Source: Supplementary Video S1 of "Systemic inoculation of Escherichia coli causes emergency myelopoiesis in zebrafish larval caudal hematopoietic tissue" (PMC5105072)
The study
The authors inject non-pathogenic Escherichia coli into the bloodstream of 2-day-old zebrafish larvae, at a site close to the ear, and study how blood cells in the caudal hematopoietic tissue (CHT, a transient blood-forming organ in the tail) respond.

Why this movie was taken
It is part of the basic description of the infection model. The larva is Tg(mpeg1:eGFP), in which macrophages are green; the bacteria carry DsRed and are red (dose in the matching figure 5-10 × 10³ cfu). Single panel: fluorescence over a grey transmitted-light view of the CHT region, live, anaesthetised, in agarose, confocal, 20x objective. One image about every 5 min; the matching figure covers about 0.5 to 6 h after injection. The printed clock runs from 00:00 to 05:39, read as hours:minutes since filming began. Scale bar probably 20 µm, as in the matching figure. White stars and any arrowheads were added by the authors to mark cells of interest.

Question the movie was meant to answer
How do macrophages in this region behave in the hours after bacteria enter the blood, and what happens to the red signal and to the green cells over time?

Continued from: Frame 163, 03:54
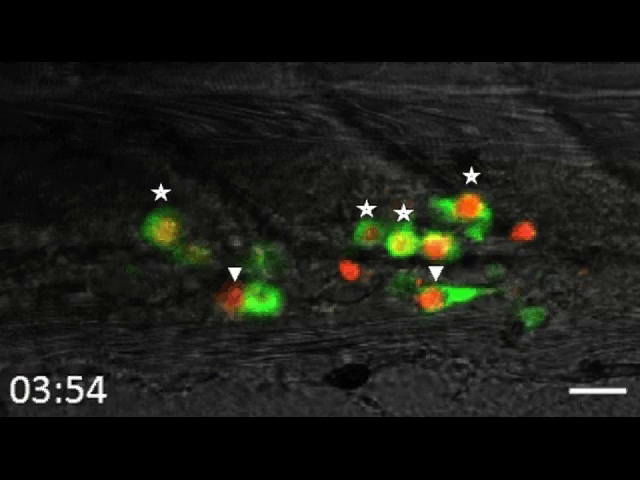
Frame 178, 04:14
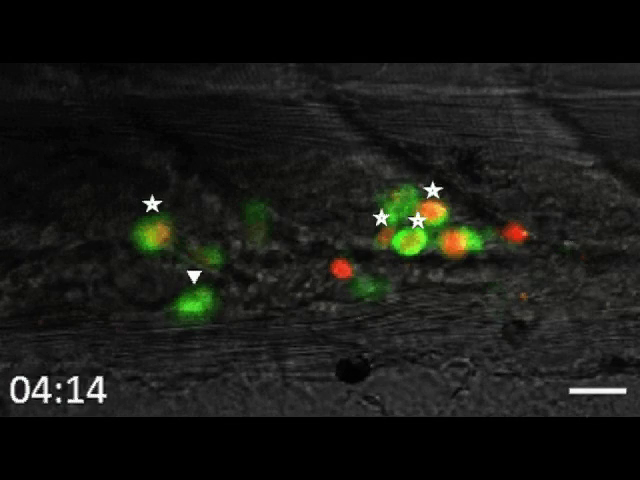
The two arrowheaded pairings of macrophage and DsRed body prove unstable in this view. By 03:59 the tailward pair has moved roughly 40 µm headward along the ventral CHT with DsRed still leading, then it is gone. That is about 8 µm per minute, close to its pace in the previous step and with the DsRed body unchanged in size and brightness, so crawling by the macrophage or its cargo cell, or slow rolling along a vessel wall, is likelier than free carriage in the blood, which would sweep it away at once. By 04:04 the remaining arrowhead marks a macrophage without visible DsRed. The headward carrier, already dimmer, probably separated or left focus, since complete digestion of stable DsRed within five minutes is unlikely; a swap of cells cannot be excluded.

The starred loaded macrophages instead draw into a tight group. The upper one creeps headward and retracts its eGFP lobes around its DsRed. The middle one briefly stretches, then rounds with a clearer eGFP rim and a dimmer DsRed core, perhaps from cargo breakdown or defocus. Its headward partner loses most visible eGFP while faint DsRed remains, consistent with early damage or leaving the plane.

Another DsRed-poor macrophage approaches the small central DsRed body and dims without engulfing it.

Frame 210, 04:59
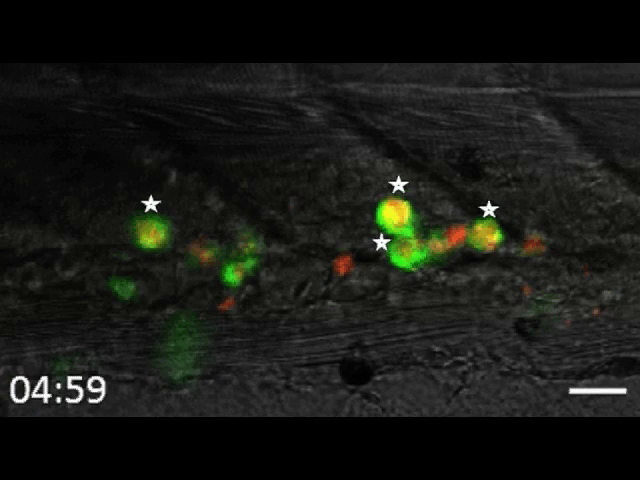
The loaded macrophages hold position and rework their cargo rather than disperse. In the tailward cluster, the upper starred cell brightens by 04:29, separates into an eGFP-rich lobe and a DsRed body at 04:49, then is a compact double-positive sphere by 04:59. This fits cargo shifting to one side and being drawn back in, although two overlapping cells are possible. Renewed eGFP there makes my early-damage reading of the dim partner less secure, but only two loaded cells remain distinct.

The newly starred tailward macrophage is contacted by a bare DsRed body, which appears to pass over it and lie headward by 04:59 without stable uptake. Its own DsRed core becomes dimmer and more mixed with eGFP, perhaps through phagosome breakdown or rotation.

Likewise, a DsRed-poor macrophage rounds beside the small central body by 04:34, then disappears without engulfing it.

Headward, the arrowheaded macrophage becomes a broad, faint patch, probably leaving focus. A lumpy eGFP body with little DsRed appears nearby; branching, several cells and early fragmentation all fit.

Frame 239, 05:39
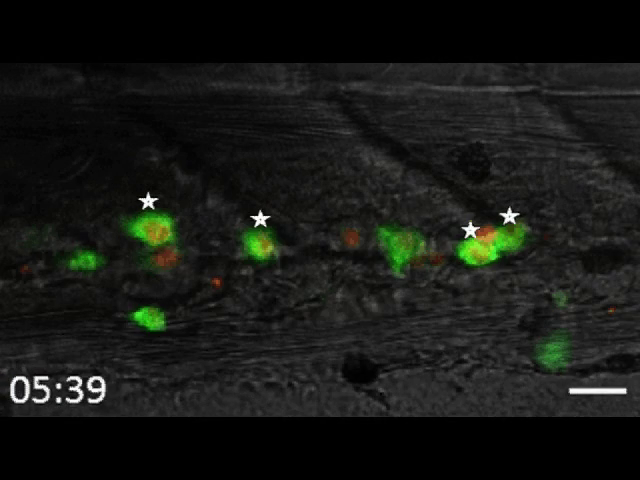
Loaded macrophages survive as visible cells and rework their cargo, while less-loaded ones range widely. In the tailward cluster, the upper sphere slides past its partner and creeps roughly 30 µm tailward by 05:39, if tracked correctly. By 05:19 its eGFP reaches the DsRed body beside it, yet that body still protrudes at 05:39. The partner keeps an eGFP rim around a fading core and ends broad and DsRed-poor; the tailward cell's core also dims between 05:04 and 05:24 while its rim remains. The second-star macrophage is still in place, with less than half the DsRed, relative to its eGFP, that it had at 00:44. This pattern fits phagosomal breakdown, but DsRed bodies without eGFP dim here too, so bleaching or defocus contributes. The dimming at 05:29 mostly reverses in eGFP, so it does not indicate death.

Headward, a macrophage bordering DsRed rounds around it by 05:39, probably completing uptake. A lightly loaded one crawls ventrally out of the plexus.

The area with visible DsRed halves from 04:59, to about a fifth of its peak near 00:34 and back to roughly its level at 00:00; about three quarters of it now overlaps eGFP, consistent with clearance. eGFP-positive area ends close to where it began, so no overall loss of macrophages shows here, though cells keep entering and leaving the plane.

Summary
The CHT acts as a filter for bloodstream bacteria: macrophages in and around its slow-flowing vein plexus catch them, enclose them in phagosomes and probably break them down. At 00:00 some macrophages already overlapped DsRed. By 00:19 a bordering bacterial mass was being engulfed, and by 00:39 loaded macrophages were rounding up. The area with visible DsRed rose about 4.5-fold to a peak near 00:29-00:34 and stayed within about 15% of it until 01:19, much of it in rounded, cell-sized bodies with little or no eGFP, probably bacteria-filled cells of other types or clumps. From 01:14 to 02:34 more macrophages acquired DsRed cores within eGFP. They moved less than DsRed-poor neighbours, which branched and searched, although some loaded cells still crawled. From 02:44 to 04:14 contacts with bare DsRed bodies often failed or came apart, including two of the three overlaps at 03:49. DsRed area halved by about 03:54 and at 05:39 was a fifth of its peak, close to its starting level. This fits phagosomal digestion plus departure of carriers, with bleaching or focus contributing, especially after 05:00, when bare bodies dimmed too.

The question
Macrophages take up E. coli within the first hour, round around the load and stay active for hours, while less-loaded macrophages patrol. DsRed first spreads, then becomes sparser, dimmer and increasingly associated with macrophages: the share overlapping eGFP goes from about a quarter at 00:34 to about 60% at 02:04 and 73% at 05:39. The movie answers clearly for uptake and rounding (00:00-00:59; 01:14-01:29), and partly for clearance (compare 00:34, 02:34, 05:39), because DsRed is stable and one region is not the whole animal. Other work agrees that E. coli is quickly cleared from zebrafish blood, mainly by macrophages, and degraded (PMC3764221). The fate of the eGFP-positive cells is less settled. eGFP-positive area ends about where it began, and the second-star macrophage stays loaded and nearly in place from 00:39 to 05:39, so uptake is not uniformly lethal within this period. The isolated starred macrophage disappeared by 01:14 and others dimmed, but death, departure and defocus look alike here.

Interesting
First, rounded eGFP-negative bodies carry much of the early DsRed (00:59, 02:34, 03:34), and some change shape or position. They could be infected neutrophils, which engulf E. coli well in solid tissue (PMC4073276), with endothelium holding any stationary ones; macrophages that have lost their eGFP are another option. I am moderately sure that some are cells, but unsure of their type. A triple-label larva with neutrophil and endothelial reporters would test this.

Second, macrophage contact often does not lead to stable uptake (02:14-02:44, 03:49-04:14). A living carrier may shield its bacteria until it dies and shows "eat-me" signals. The failed contacts are fairly secure; the explanation is a guess. Annexin V or a caspase reporter, with fast z-stacks, would show whether death precedes engulfment.

Third, loaded macrophages round up and tend to slow, while their DsRed cores fade over hours. In the second-star macrophage, DsRed relative to eGFP falls by more than half between 00:44 and 05:39. In a companion movie from the same paper, bare DsRed bodies keep their brightness for over five hours, so the fading is not simply the dye's lifetime, though illumination may differ. Cargo volume or activation could redirect actin from crawling to phagosome handling. I am fairly sure of the rounding, less of digestion as the cause of fading. Tracking 3D speed against load, with a pH-sensitive bacterial label, heat-killed bacteria and bead controls, would separate these causes.

